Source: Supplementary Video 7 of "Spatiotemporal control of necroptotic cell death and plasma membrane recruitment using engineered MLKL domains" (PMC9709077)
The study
The authors fuse part of MLKL, the protein that carries out necroptosis (a form of programmed necrotic death), to CRY2olig, a plant photoreceptor domain that clusters in blue light. They use this tool, FLAG-MLKL-CRY2olig, to switch on MLKL with light in cultured human HEK293T cells.

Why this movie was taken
To look at MLKL-expressing cells and their neighbours together. Two sets of cells were transfected separately, then co-cultured: one with FLAG-MLKL-CRY2olig-mCherry (red), the other with the calcium sensor GCaMP6 (green, brighter when calcium rises). Propidium iodide (1 µg/ml), a dye that stains nuclei of permeabilised cells, is in the medium and is also red, so red may come from either source. Single panel, red and green overlaid, live spinning disc confocal imaging. The printed clock appears to be min:s after the first blue light, from 08:30 to 11:34, about 1 s per frame. No scale bar is visible in the frames seen.

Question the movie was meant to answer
What happens over time in the red cell, and does calcium in the green cells change, where and when?

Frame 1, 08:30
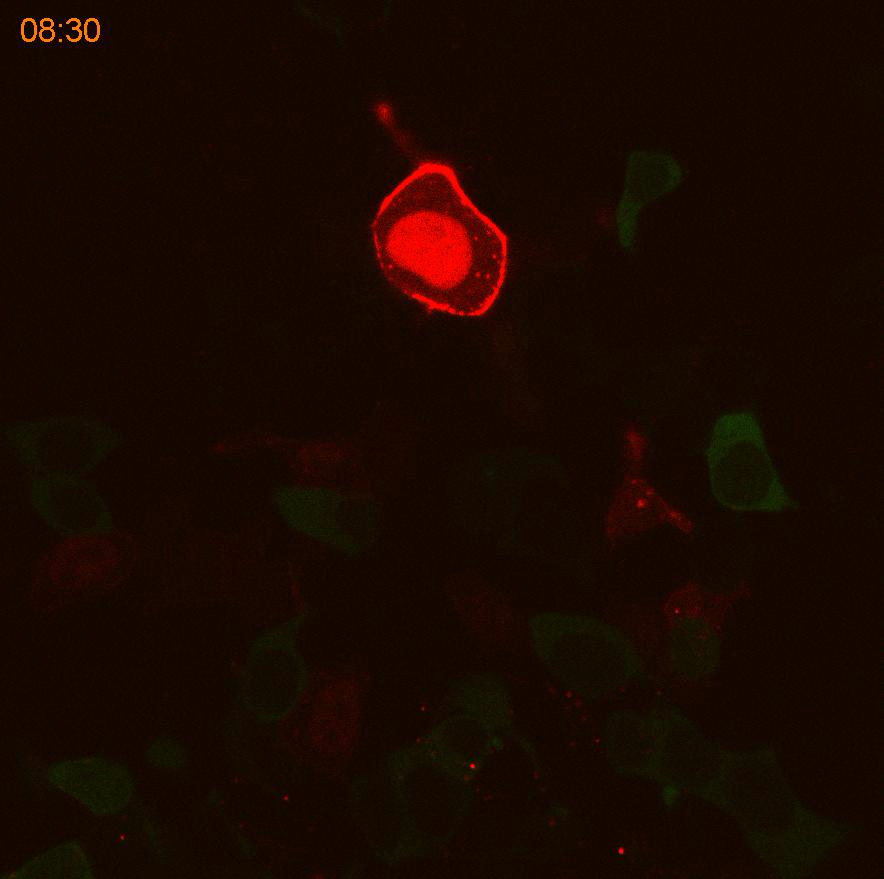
MLKL normally waits inactive in the cytosol until RIPK3 phosphorylates it; it then oligomerises, moves to the plasma membrane and makes it leaky, which is necroptosis. Here, blue light clusters the CRY2olig domain and so should bypass the upstream kinases. The co-culture asks whether a cell killed this way affects neighbours that carry only GCaMP6, since a leaking cell could release ATP or other signals that raise their calcium.

By 08:30 of illumination, one strongly expressing cell already appears to have MLKL at its membrane: the mCherry signal forms a bright, nearly continuous rim, beaded along its lower edge, with small puncta in an otherwise dim cytoplasm. Its nucleus is also intensely and evenly bright. This may be propidium iodide bound to DNA, meaning the membrane is already permeable, or nuclear fusion protein; one frame cannot separate them. The cell still keeps an angular, attached outline and a thin process, without obvious ballooning.

Other, dimmer cells probably express less MLKL; one has a few puncta but no comparable rim. The GCaMP6 cells are uniformly faint, several with darker nuclei as expected for a largely cytosolic sensor, consistent with resting calcium. The brightest may simply carry more sensor.

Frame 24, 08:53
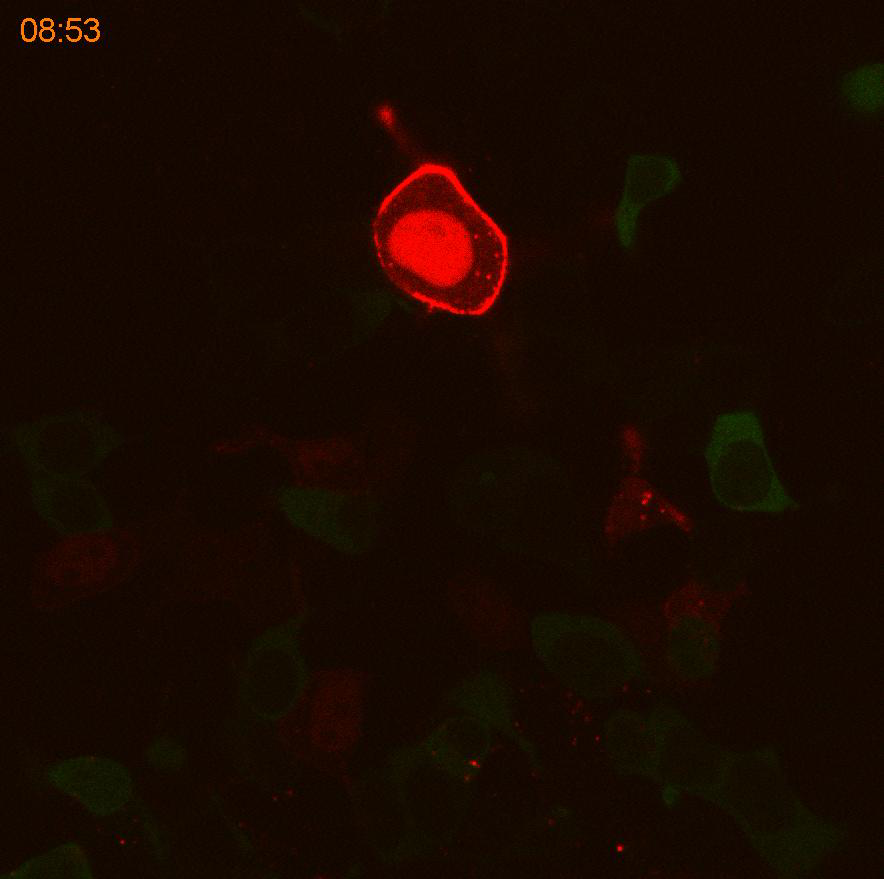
Calcium probably rises briefly in a GCaMP6 cell touching the MLKL cell, the first hint that the dying cell affects a neighbour. At 08:34 a faint GCaMP6 signal hugs the MLKL cell's lower left membrane; it has faded by 08:38. By 08:53 a weak signal returns there and extends farther into the neighbour. Seconds-long, repeated rises fit calcium entry or store release, perhaps triggered by ATP or another factor leaking from the MLKL cell. Spontaneous activity remains possible, as the signals are weak.

A distant cell at the upper right edge also becomes visible by 08:49 and stays bright at 08:53. It probably has raised calcium too, but closer GCaMP6 cells stay at baseline, so a signal spreading outward from the MLKL cell does not readily explain it.

The MLKL cell itself keeps its rim, puncta and size. Its nuclear signal shows no clear rise, so propidium iodide entry during this interval is not evident, though near-saturated signal could hide it.

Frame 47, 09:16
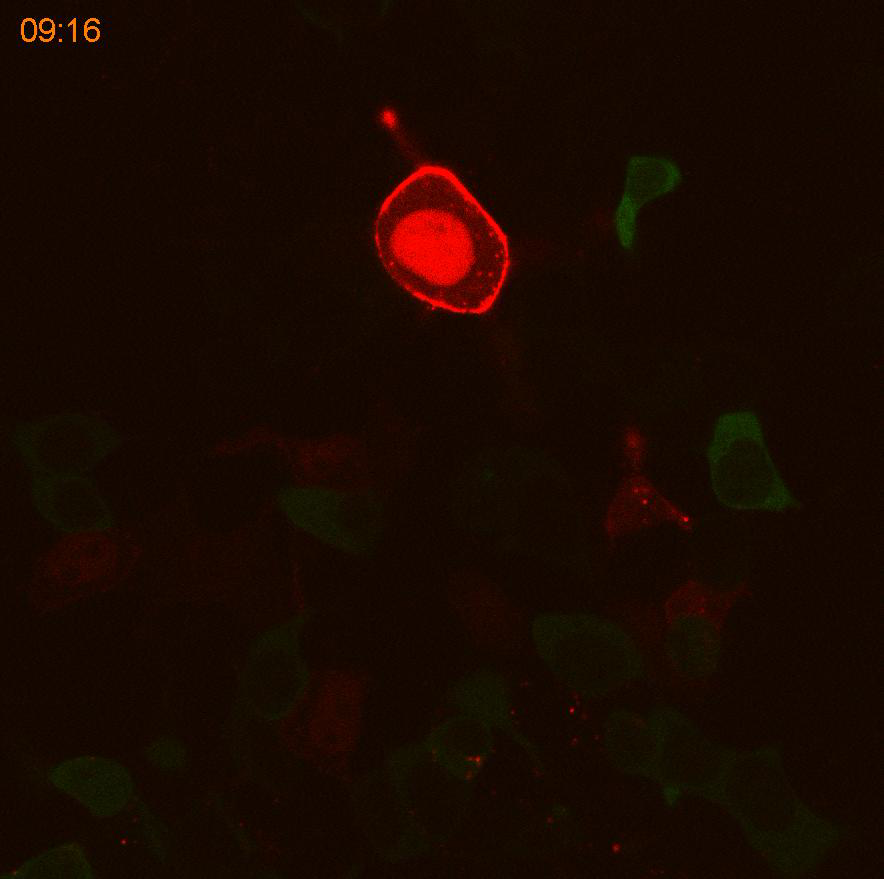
Calcium in the GCaMP6 cell touching the MLKL cell now rises throughout its cytoplasm. The weak signal at the contact at 08:53 fills the cell by 08:54 to 08:55, outlining its darker nucleus, then decays and is gone by about 09:01. Starting at the contact side and spreading within 1 to 2 s fits a local trigger followed by calcium release from the ER, then slower clearance by pumps. At 09:05 a separate rise lasting about 2 s hugs the MLKL cell's lower left membrane without filling a cell, so a small part of a neighbour can respond alone.

A second, non-touching GCaMP6 cell to the right responds more slowly: it rises from about 08:56, peaks near 09:08 and by 09:16 still keeps about a third of its rise. A diffusible signal such as ATP could reach it, but the more distant upper right cell had already risen and fades by about 09:00, and a cell at the top edge rises weakly from about 09:08. The order is therefore not simply outward, and spontaneous activity remains possible; most other GCaMP6 cells stay quiet.

The MLKL cell keeps its rim, puncta, size and bright nucleus, so these transients occur without visible swelling or rupture.

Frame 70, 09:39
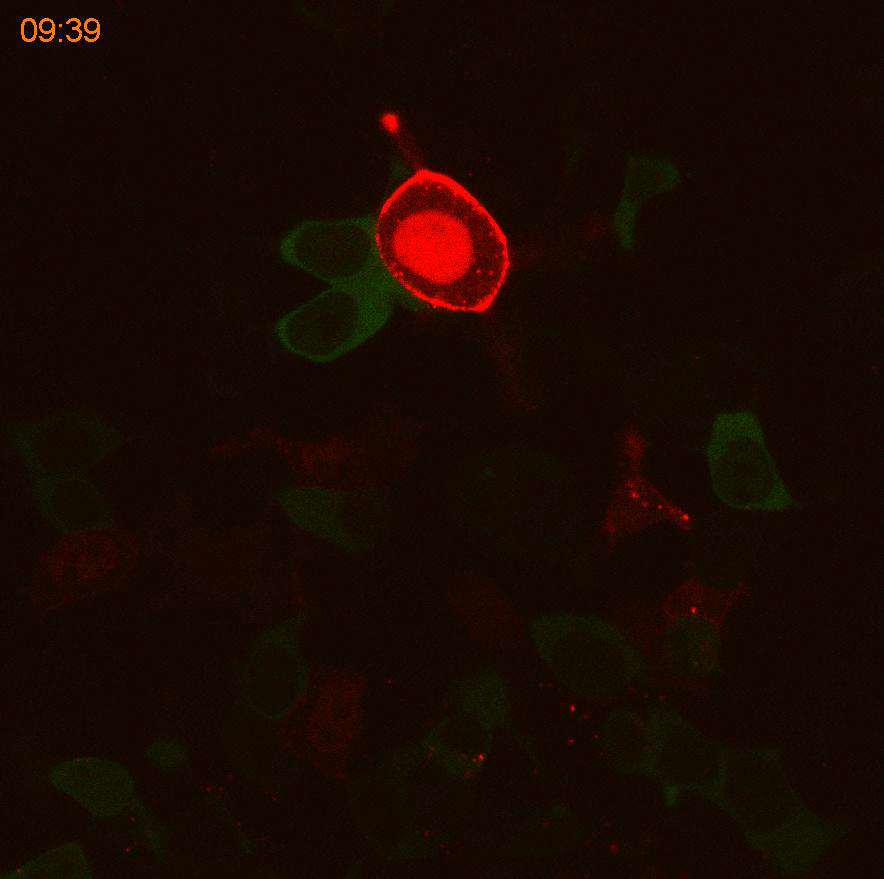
Calcium rises again beside the MLKL cell, this time in two touching GCaMP6 neighbours one after the other. Nothing is detectable through 09:35; at 09:36 a weak signal appears at the contact, at 09:37 it fills the lower neighbour around its dark nucleus, and at 09:38 it fills an upper neighbour that had stayed dark through the 08:54 pulse. These are therefore two cells, and the rise starts at the contact in the lower one. A 1 s delay fits either a shared trigger from the MLKL cell reaching them in turn or relay from one to the other, by gap junctions or released ATP. Recurrence beside the MLKL cell supports, but does not prove, pulsed local release; intrinsic oscillations in the neighbours remain possible.

The nearest non-touching GCaMP6 cell to the right, still raised at 09:16, declines until about 09:24 and stays low, so it does not share this new pulse. Most others are steady.

The MLKL cell keeps its rim and bright nucleus but rounds slightly, its outline having lost about 4% of its area. A dimmer MLKL cell at lower right shows a brighter, lasting punctum by about 09:31, probably a cluster or vesicle, but no rim.

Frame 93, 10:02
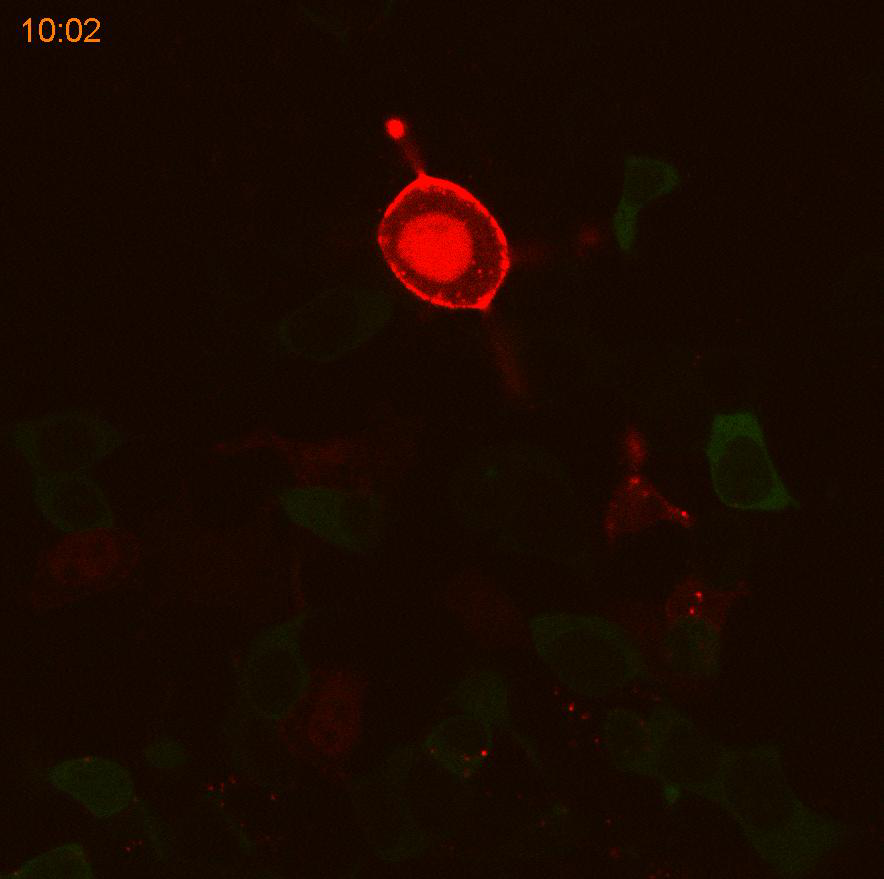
Calcium in the two GCaMP6 neighbours beside the MLKL cell stays raised for about 15 s this time. It sags together in both by 09:45 to 09:46, rises again in both at 09:47 to 09:50, then falls by 09:54. The shared second peak points to a common drive, such as renewed local ATP, or to coupling between the two cells, with continuing ER release or calcium entry balancing the pumps.

From 09:56 only the lower neighbour rises again, filling one oval cytoplasm around one nucleus while its partner stays dark; it is nearly back to baseline by 10:02. Any coupling therefore does not force them to fire together, and the solo pulse could reflect a different receptor sensitivity, store state or intrinsic oscillation.

A GCaMP6 cell at the top edge, not touching the MLKL cell, also pulses weakly from about 09:40 to 09:55 while most others stay steady. Some activity here may thus be spontaneous, and no wave spreads outward. The MLKL cell contracts: it rounds up, its outline is about 9% smaller than at 08:30 and its nucleus has shrunk slightly, while the knob on its shortening process grows. The rim stays closed. The dimmer MLKL cell at lower right gains a second punctum, still without a rim.

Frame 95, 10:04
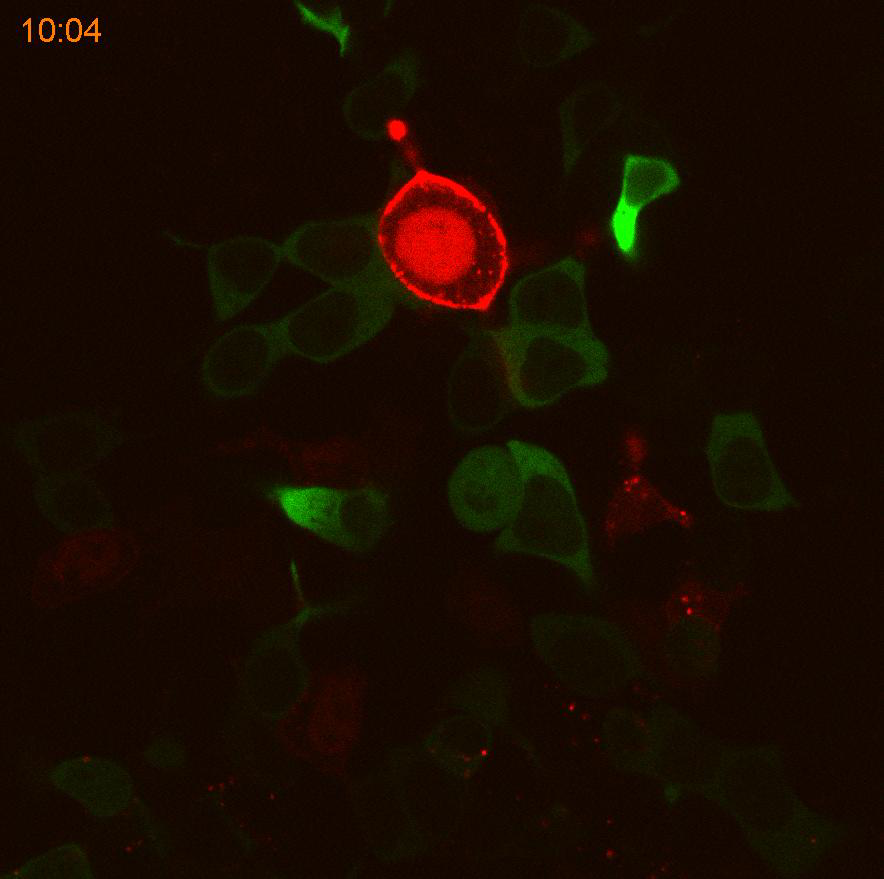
The MLKL cell's surface gives way and its neighbours respond almost at once, so it probably releases a sudden burst of a diffusible signal. At 10:03, after a minute of contraction, dim cytoplasm begins to bulge beyond the MLKL rim at upper right and the nucleus starts to enlarge; in the same frame weak sensor signal appears only next to this cell, at its lower left contact and just below its lower tip. By 10:04 the rim itself splits under the bulge and the nucleus is about 15% larger in area. This sudden swelling is what water entry through a newly permeable membrane would produce.

By 10:04 calcium also fills GCaMP6 cells on several sides, including non-touching ones up to about two cell diameters away. Cells at the left edge and bottom, and one far right, stay at baseline, which argues against a brightness artefact. Such fast spread across gaps favours a small extracellular molecule, perhaps ATP acting on purinergic receptors to release ER calcium, over gap junctions alone; in other epithelial cells, calcium waves from injured cells depend on released ATP (PMC2857883). The earlier scattered pulses may have been smaller leaks or spontaneous activity. Many neighbours were simply too dim to see at rest.

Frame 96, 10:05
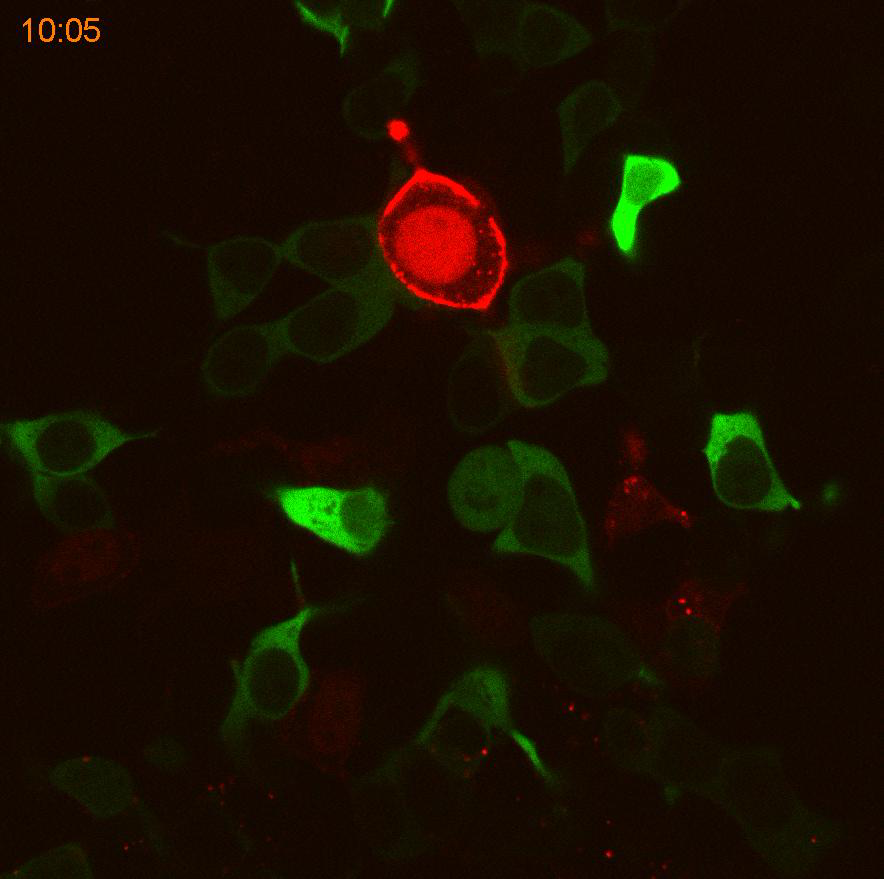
The calcium response probably moves outward from the MLKL cell, consistent with a released signal diffusing through the medium. GCaMP6 cells that were quiet a second ago now rise: the upper cell of the left-edge pair, two cells below and, more weakly, cells near the top. The far-right cell strengthens. The inner ring barely changes, so a global brightness artefact is unlikely. The front now reaches about three to four cell diameters, while the farthest cells at the bottom corners remain near baseline. Small molecules such as ATP could plausibly cover this distance in seconds.

Calcium also spreads inside cells. In the upper right cell it was highest in the lower process and now fills the cell body. A cell below and left of the MLKL cell likewise brightens on its nuclear side, as expected for regenerative ER release. Response strength does not simply fall with distance, probably reflecting differing sensor or receptor levels.

The split in the MLKL cell's rim widens about threefold in this second, and dim cytoplasm bulges through it. The bulge keeps a sharp outer edge, so some membrane with little MLKL probably still encloses it, as in a bleb. The nucleus continues to enlarge and its signal starts to fall.

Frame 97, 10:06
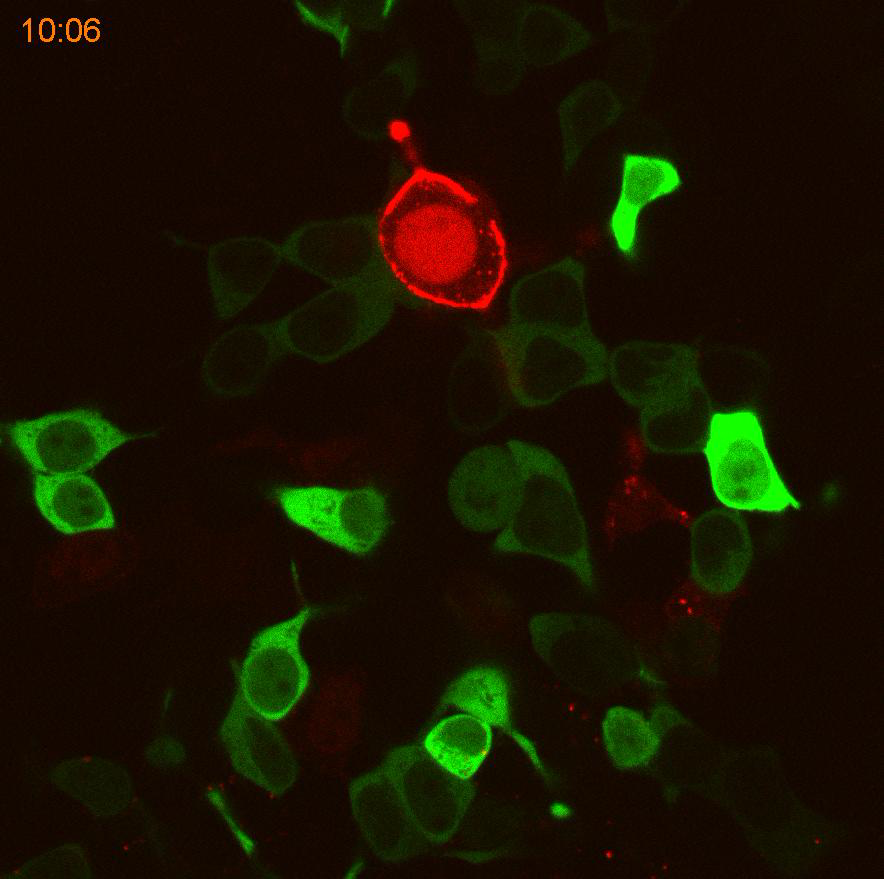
Calcium now rises in cells beyond the first responders, so the signal, probably ATP or another small molecule from the MLKL cell, is still spreading. GCaMP6 cells that were nearly dark a second ago light up: the lower cell of the left-edge pair, a cluster at the bottom and several cells on the right. The inner ring holds steady or dims slightly. The response now reaches about five to six cell diameters, while the bottom corners stay near baseline. Diffusion could cover this in about 3 s, but responding cells may also relay the signal.

Timing does not strictly follow distance. A joined pair to the right responds after some cells farther away, suggesting different receptor sensitivity or store state.

In the far-right cell, sensor signal climbs inside the nucleus as the cytoplasm saturates, probably as calcium enters through nuclear pores.

The MLKL cell's rim keeps splitting, with the two ends drawing apart beneath the bulge, so this is a real break in the MLKL-rich surface. The nucleus is larger and rounder than before the break and already dimmer, as swelling would dilute the protein inside it.

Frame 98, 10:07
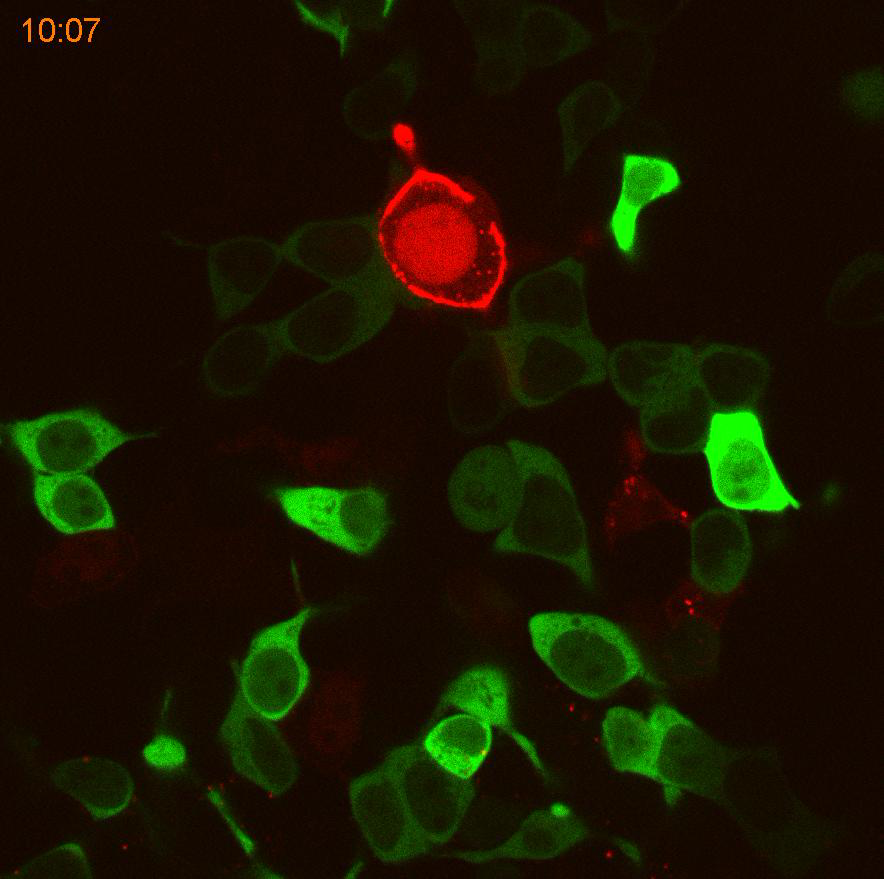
The calcium response has now reached most of the periphery, so the signal from the MLKL cell, still probably ATP or a similar small molecule, continues to spread. GCaMP6 cells near the bottom and right edges switch on, and a cell in the bottom left corner starts to brighten. The inner ring stays nearly steady, so early responders remain raised while later ones join. If HEK293T cells are about 15 µm wide, the front has covered roughly 90 µm in 3 to 4 s. That is near what diffusion from a strong source allows, and relay remains possible.

Several late cells show the rise starting locally. The oval cell at lower right had sensor signal mainly at its two ends, strongest in its process; now its whole cytoplasm fills, with the nucleus lagging. Its lower neighbour fills likewise, as expected for regenerative ER release.

The MLKL cell's rim break is still widening, but more slowly, and the bulge over it holds its outer edge. The swelling stays local: the cell has regained the outline area it had before its contraction, without ballooning. The dimmer MLKL cells show no new rim.

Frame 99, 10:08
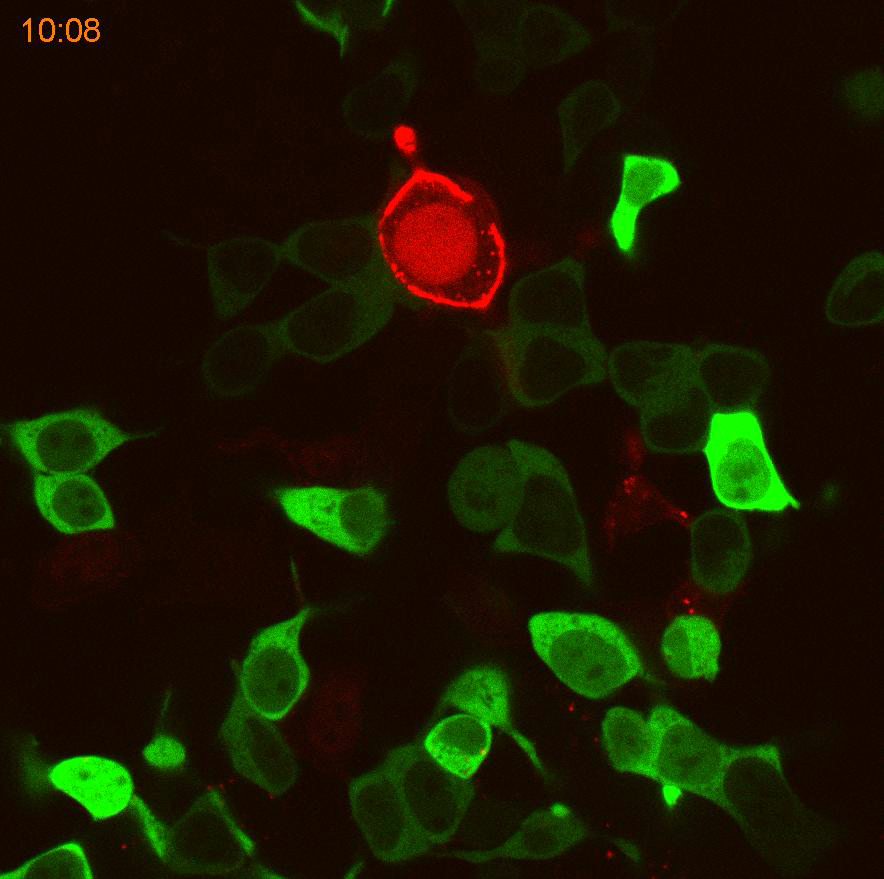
Calcium has now risen as far as the corners of the field, about 5 s after the first responses, so the signal spreading from the MLKL cell is still recruiting cells. In the lower left corner, one GCaMP6 cell goes from a faint rim around a dark nucleus to nearly uniform brightness, and its two neighbours rise with it. Nuclear sensor signal climbs within this second, leaving only small dark spots that are probably nucleoli, so calcium reaches the nucleus quickly here.

At about seven cell diameters, perhaps 110 µm, this remains near what ATP diffusion from a strong source could manage; relay is still possible.

Distance alone does not set the timing: a GCaMP6 cell at the right edge and one beside the dim punctate MLKL cell light up only now, after more distant cells below. Lower receptor sensitivity or uneven diffusion paths may delay them.

The inner ring stays raised. In the MLKL cell the rim break persists under its bulge, and the enlarged nucleus dims further while the cytoplasm above it brightens, consistent with dilution in a swelling nucleus and perhaps leakage of fusion protein out of it.

